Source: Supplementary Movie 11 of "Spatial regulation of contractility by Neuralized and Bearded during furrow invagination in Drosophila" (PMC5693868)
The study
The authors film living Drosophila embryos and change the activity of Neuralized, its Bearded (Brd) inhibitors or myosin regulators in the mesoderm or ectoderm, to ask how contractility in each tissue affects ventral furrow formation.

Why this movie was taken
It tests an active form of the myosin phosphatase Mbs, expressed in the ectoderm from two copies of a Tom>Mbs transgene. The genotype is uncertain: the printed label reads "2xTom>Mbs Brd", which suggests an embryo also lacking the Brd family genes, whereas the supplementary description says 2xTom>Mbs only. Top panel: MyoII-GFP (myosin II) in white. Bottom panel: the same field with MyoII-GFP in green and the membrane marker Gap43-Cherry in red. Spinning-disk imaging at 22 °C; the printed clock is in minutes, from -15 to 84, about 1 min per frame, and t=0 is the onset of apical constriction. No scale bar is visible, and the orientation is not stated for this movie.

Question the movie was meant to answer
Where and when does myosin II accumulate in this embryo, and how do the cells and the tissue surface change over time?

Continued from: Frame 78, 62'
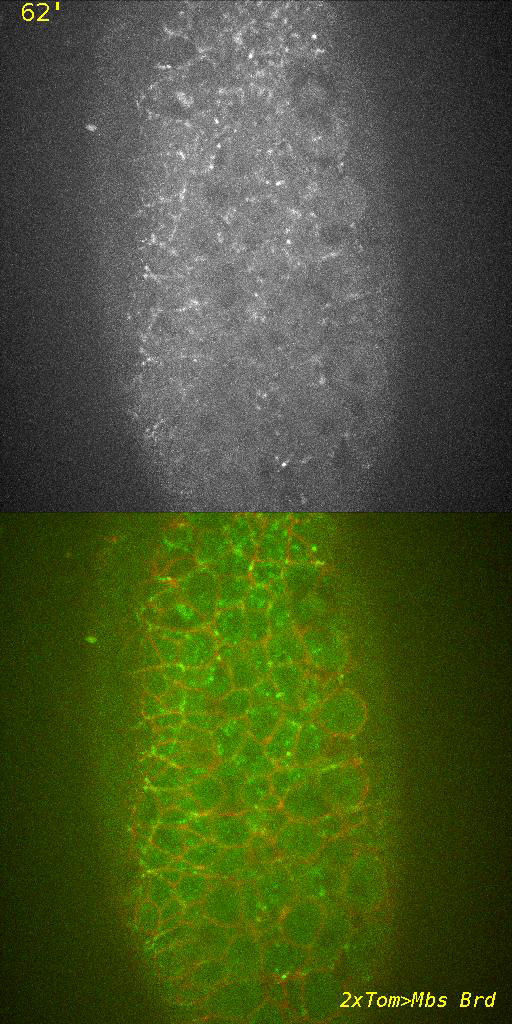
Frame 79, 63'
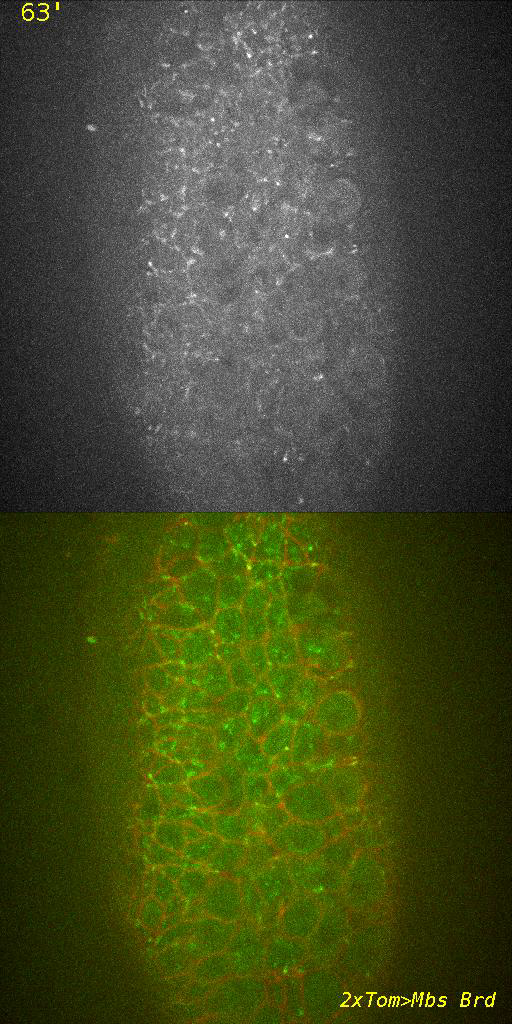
Little changes in this minute: the ectoderm stays split between a flank of rounded, probably mitotic cells and a flank that keeps its myosin. Gap43-Cherry shows the rounded cells holding their shape and place with no cleavage furrow, so they have not visibly begun to divide.

In a few broad or rounded cells, MyoII-GFP now shows a very faint partial rim. This could be myosin spread around the cortex, which in other mitotic cells helps generate rounding tension, in place of apical clusters. However, the rim is barely above noise, and a small focus shift could reveal it.

On the opposite flank, cells remain stretched toward the midline, and their myosin looks more like separate spots than continuous strings, a difference still within minute-to-minute flicker. One short myosin bar beside the rounded cells persists, so it is probably a stable junctional or post-division structure rather than a pulse. None of this separates an Mbs effect from normal cell-cycle remodelling.

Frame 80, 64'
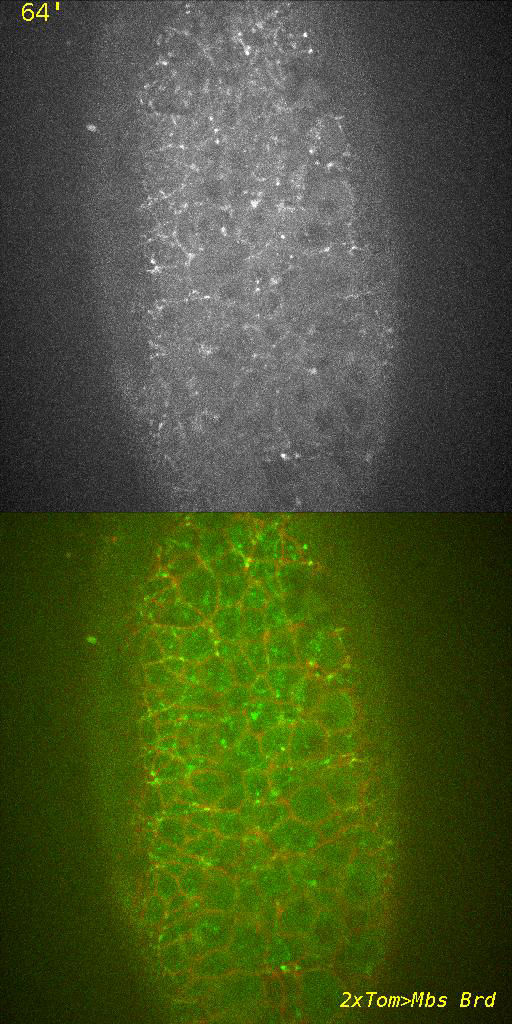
The ectoderm's junctional actomyosin is still assembled as strings on the flank that keeps its myosin. At 64 min MyoII-GFP again forms thin lines across the embryo axis there, some following shared borders and meeting at cell corners, so the spottier pattern at 63 min was not a lasting loss of tension-bearing structure. Similar short strings are also visible on the opposite flank, between and beside the large rounded cells. The whole GFP field, including the space outside the embryo, is brighter than a minute earlier, and relative to the cytoplasmic haze the first flank has gained nothing, so this is not a burst of recruitment.

The rounded, probably mitotic cells keep their size and show no cleavage in Gap43-Cherry. The faint myosin rim suggested at 63 min is weaker and patchier around the same cell, so I would not treat it as established mitotic cortical myosin. The short bar beside these cells persists and now looks like part of a longer junctional string, which makes a contractile-ring remnant less likely. Mbs still permits organized junctional myosin.

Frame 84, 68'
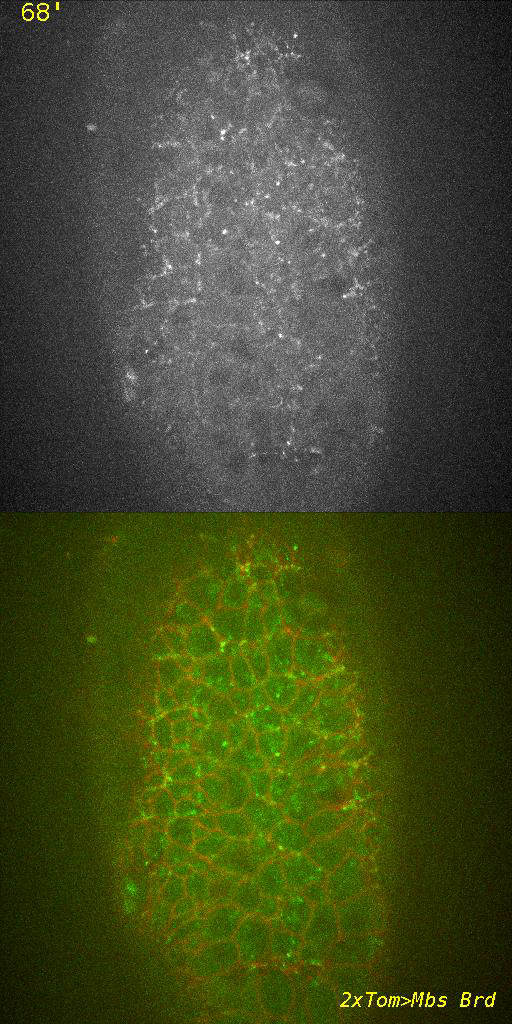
The ectoderm's apical myosin is becoming more evenly spread, which fits the earlier reading of cells rebuilding contractility out of phase. Between 65 and 68 min, bright MyoII-GFP spots and short strings roughly double on the flank that held the rounded, low-myosin cells, while the opposite flank keeps its myosin. The earlier asymmetry is therefore largely gone. Some rounded cells now blend into more angular neighbours in Gap43-Cherry, as expected during mitotic exit, but others stay broad. Changing depth may contribute, because the sheet tapers at one end as its edges leave the focal plane.

Near the opposite end, cell borders line up in a nearly straight row across several cells, and MyoII-GFP spots sit along it at 64–66 and 68 min. Such aligned, myosin-bearing junctions resemble parasegment boundaries, where actomyosin is enriched and kept through the extended germband stages (PMC9687003), although no segment marker is shown.

Near the midline, a compact medial cluster spreads into several foci within one or two cells by 65–66 min, then weakens by 68 min. That resembles a transient actomyosin pulse, without an obvious lasting reduction in apical area. Mbs at this level thus still permits local myosin recruitment.

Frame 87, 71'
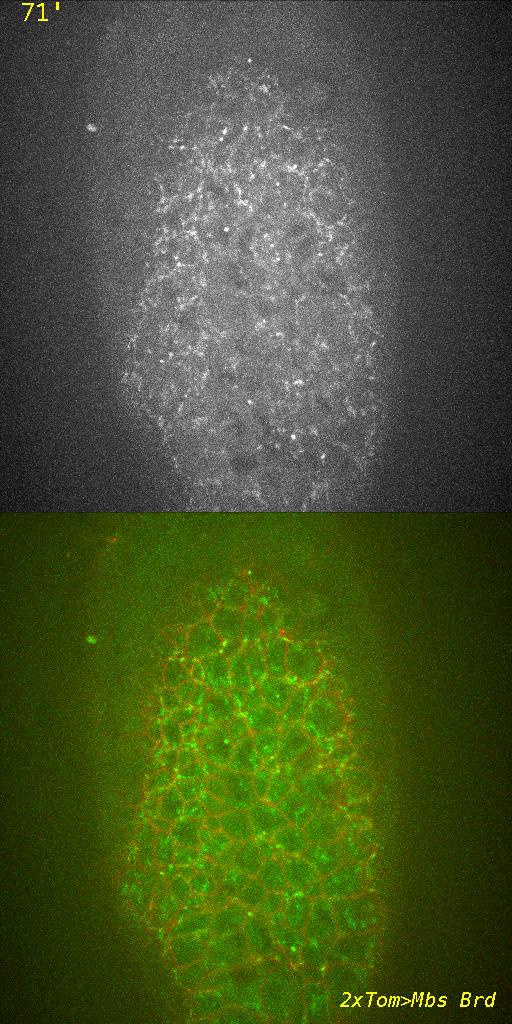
The ectoderm is slowly regaining apical contractility, and the recovery reaches the region of broad, low-myosin cells. From 68 to 71 min, the clearest gain is toward that end, where small MyoII-GFP foci continue to multiply; one flank and the midline gain slightly and the other flank holds level. Part of the apparent strengthening at 71 min is only a brighter frame. Gap43-Cherry shows fewer very large, rounded apices there by 71 min and more medium-sized, angular ones. This fits post-mitotic cells rebuilding cortical actomyosin through Rho1–Rok, in line with the division seen in this region at 60–62 min.

A more superficial focal plane could exaggerate the gain, because the visible sheet also retreats at its tapered end and narrows at the other.

Individual clusters change from minute to minute, while a few junctional strings on the flanks persist, suggesting dynamic medial myosin alongside longer-lived junctional myosin. No apices shrink together and no new fold forms, so this myosin is not producing furrow-like constriction. Any Mbs activity remaining at this stage does not prevent the recovery.

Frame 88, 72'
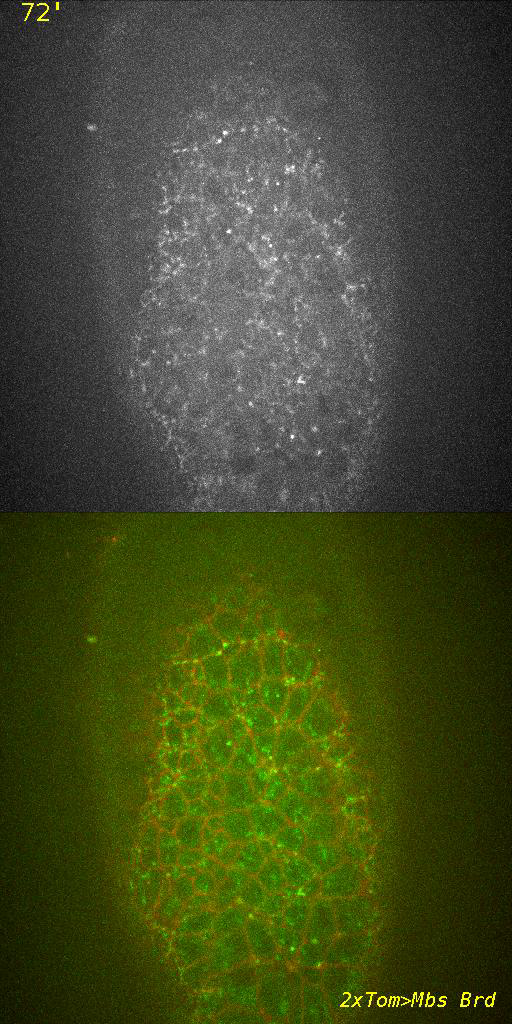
Some ectodermal cells are now linking their junctional myosin across several neighbours. Toward the tapered end, MyoII-GFP spots that were separate at 71 min form a nearly continuous, beaded arc across the embryo axis, and Gap43-Cherry places it along aligned cell borders. Cells on its inner side look elongated along the embryo axis, abutting it side by side. In normal embryos, similar supracellular cables form at parasegment boundaries, where tension keeps cell populations apart, so this may be one. Myosin beyond the arc dims in the same minute, however, so the surface there is probably dropping below focus, and the arc could instead mark the rim of a bend or shallow fold. Whether it persists will help decide.

Elsewhere, recovery does not clearly continue. A bright string near the midline breaks into weaker foci while others appear nearby, and flank myosin stays patchy, within normal minute-to-minute turnover. Mbs, if still active, does not prevent this multicellular myosin alignment.

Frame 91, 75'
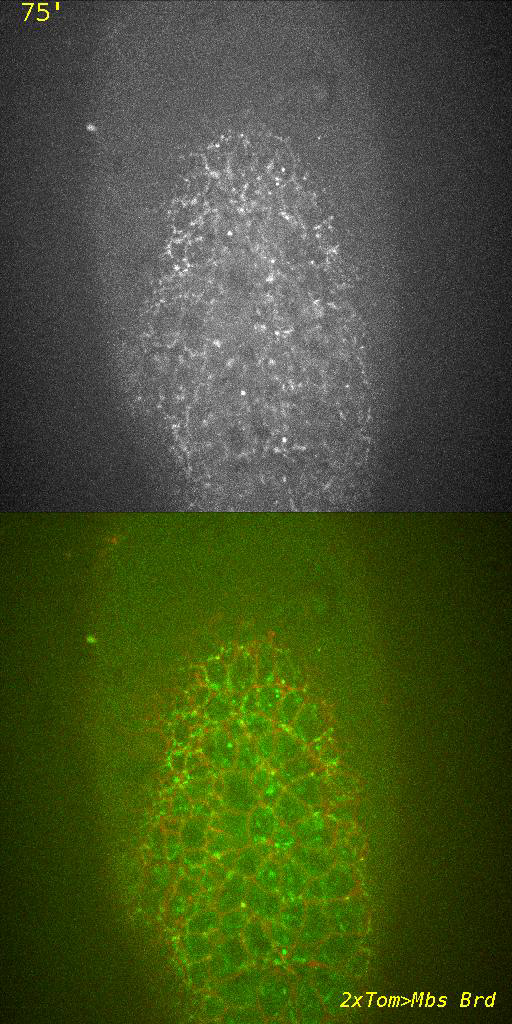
The ectoderm's multicellular myosin arc does not hold as a stable cable. It is still recognizable at 73 and 74 min but shorter, and by 75 min MyoII-GFP is broken into spots around the outermost cells while the tissue beyond has largely left view. This favours the rim of a bending or sinking surface over a lasting boundary cable, though loss of focus could also fragment a cable.

The straight row of borders near the opposite end is the better boundary candidate. Gap43-Cherry keeps it across the embryo axis throughout, and after thinning at 70–71 min its MyoII-GFP dashes become clearer again along part of it at 74–75 min. Aligned junctions that repeatedly regain myosin fit tension at a parasegment-like boundary, but a shallow groove could look similar.

One flank near the tapered end keeps bright junctional myosin outlining several cells, while broad central cells stay sparse, with brief foci. Contractility is thus regionally patterned, without coordinated apical shrinkage. A Mbs contribution remains unresolved.

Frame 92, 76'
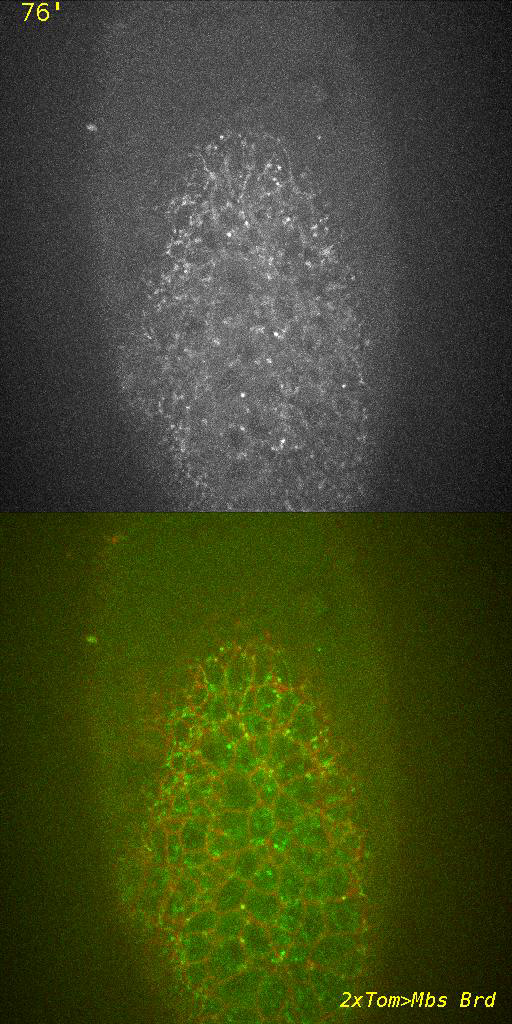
The ectoderm's myosin pattern barely changes in this minute, and the best boundary candidate remains plausible. Near the end opposite the taper, the MyoII-GFP dashes along the straight row of borders have mostly faded to isolated spots, but Gap43-Cherry still shows the row itself. Its myosin already thinned and returned once, at 70–75 min, so a one-minute fade does not argue against a boundary; it may turn over or be only intermittently in the plane. The GFP signal is also dimmer across the whole field in this frame, and relative to the cytoplasm the flanks keep their junctional myosin, so the softer look is not disassembly.

At the tapered end, thin MyoII-GFP lines now follow the long borders of cells elongated along the embryo axis. These could be junctions under tension, but where the sheet curves away, the plane probably cuts lateral membranes obliquely. The arc has not re-formed, which further favours a bending rim over a cable.

Several compact central foci hold their places, so they are probably stable structures rather than contractile pulses. No apices shrink together, and Mbs remains untested here.

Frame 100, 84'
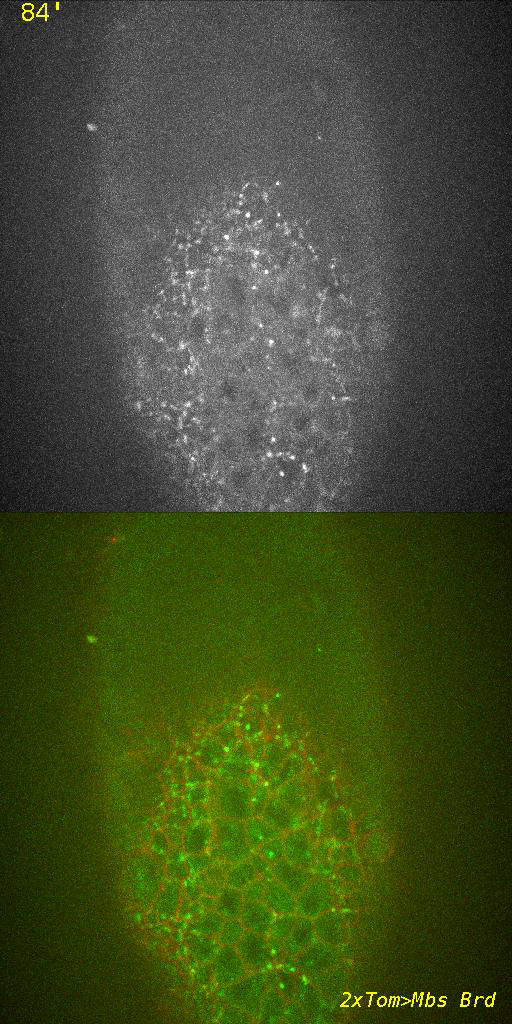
The ectoderm keeps a regional division of contractility to the end of the movie. By 83–84 min, flank cells carry longer junctional MyoII-GFP strings, some running along the embryo axis, so the earlier cross-axis bias is less clear. Broad central cells have little apical myosin and clear dark patches, probably interphase nuclei, and Gap43-Cherry shows no coordinated apical shrinkage.

Near the end opposite the taper, a short cross-axis myosin bar is present from about 80 min to the end. It lies on the same straight row of borders that has carried myosin on and off since about 64 min, so it is better read as tension returning to a parasegment-like boundary than as a contractile ring.

Several compact foci near the midline stay nearly fixed for eight minutes, far longer than contractile pulses. They may be midbody remnants of earlier divisions, although none was traced to one. These foci hold their places while the tapered edge retreats, so the surface there is probably curving or dropping below focus rather than sliding away. Overall, the mesoderm invaginated and stayed in, and the ectoderm extended and later assembled myosin without the furrow unfolding seen in the study's Brd mutants, which fits Mbs offsetting Brd loss.

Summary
In the *Drosophila* mesoderm, Fog/T48–Rho1–Rok signalling is known to recruit apical myosin II, whose pull folds the tissue inward while the ectoderm yields. Here MyoII-GFP stayed diffuse and apices similar from -15 to about -1 min. Clusters then appeared in scattered cells and by 4 min filled a band several cells wide along the embryo axis. By 7 min the band was dense and one end was sinking. A second depression opened opposite by 10 min, and the bridge between them went under by 11 min. Neighbouring cells stretched toward the midline with almost no apical myosin, probably passively. The furrow widened slightly until 18–19 min, then its lips met (21–25 min) and the surface sealed by about 34 min. Meanwhile, from about 21 to 48 min, the germband extended: cells flowed some eight cell lengths toward the end that folded first, peaking at 33–36 min, and exchanged neighbours. Ectodermal myosin rose from about 29 min as small clusters and junctional strings, many across the embryo axis. From about 43 min, regions of rounded, myosin-poor cells appeared, probably mitotic; one appeared to divide at 60–62 min, and clusters later returned. No new furrow formed by 84 min.

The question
The movie answers the descriptive question clearly for the mesoderm: myosin II accumulates apically in the midline band from about 1 min (4 and 7 min frames), its apices shrink, and the tissue invaginates by 11–12 min while flanking cells stretch. In the ectoderm, myosin is sparse during furrowing and rises from about 29 min (38, 49, 68 and 84 min), as the sheet converges and extends. Focal depth, curvature and division blur later patterns. The genotype is almost certainly Brd mutant with two Tom>Mbs copies, because Supplementary Movie 10, so described, shows the same embryo. The movie alone does not show what Mbs does. However, compared with Movie 8, bright ectodermal myosin here covers about three to seven times less area than in the Brd mutant at 38–50 min and is at or below wild type, and the furrow stays closed. That supports Mbs suppressing the excess myosin caused by Brd loss, with one embryo per genotype and possible imaging differences as limits.

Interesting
First, the furrow sank from both ends and left a myosin-rich bridge (7–11 min). Curvature or earlier activation might favour the ends. I am fairly sure of the sequence, but not the cause; embryo tilt could contribute. Light-sheet imaging with laser cuts across the bridge would test it.

Second, the germband extended at a near wild-type rate despite low ectodermal myosin (21–48 min). A modest but polarized network may suffice, with the invaginating posterior endoderm also pulling. I am confident of the flow and moderately so of the neighbour exchanges, followed in only a few dozen cells. Imaging tagged Mbs and phospho-myosin while cutting the tissue free from the posterior end would separate these forces.

Third, groups of broad or rounded cells lacked apical myosin, and clusters later returned (from about 43 min). Mitotic entry may temporarily dismantle apical contractility. I am fairly confident, since one broad cell appears to divide, but a histone marker and *string* mutants, which block these divisions, would test it.

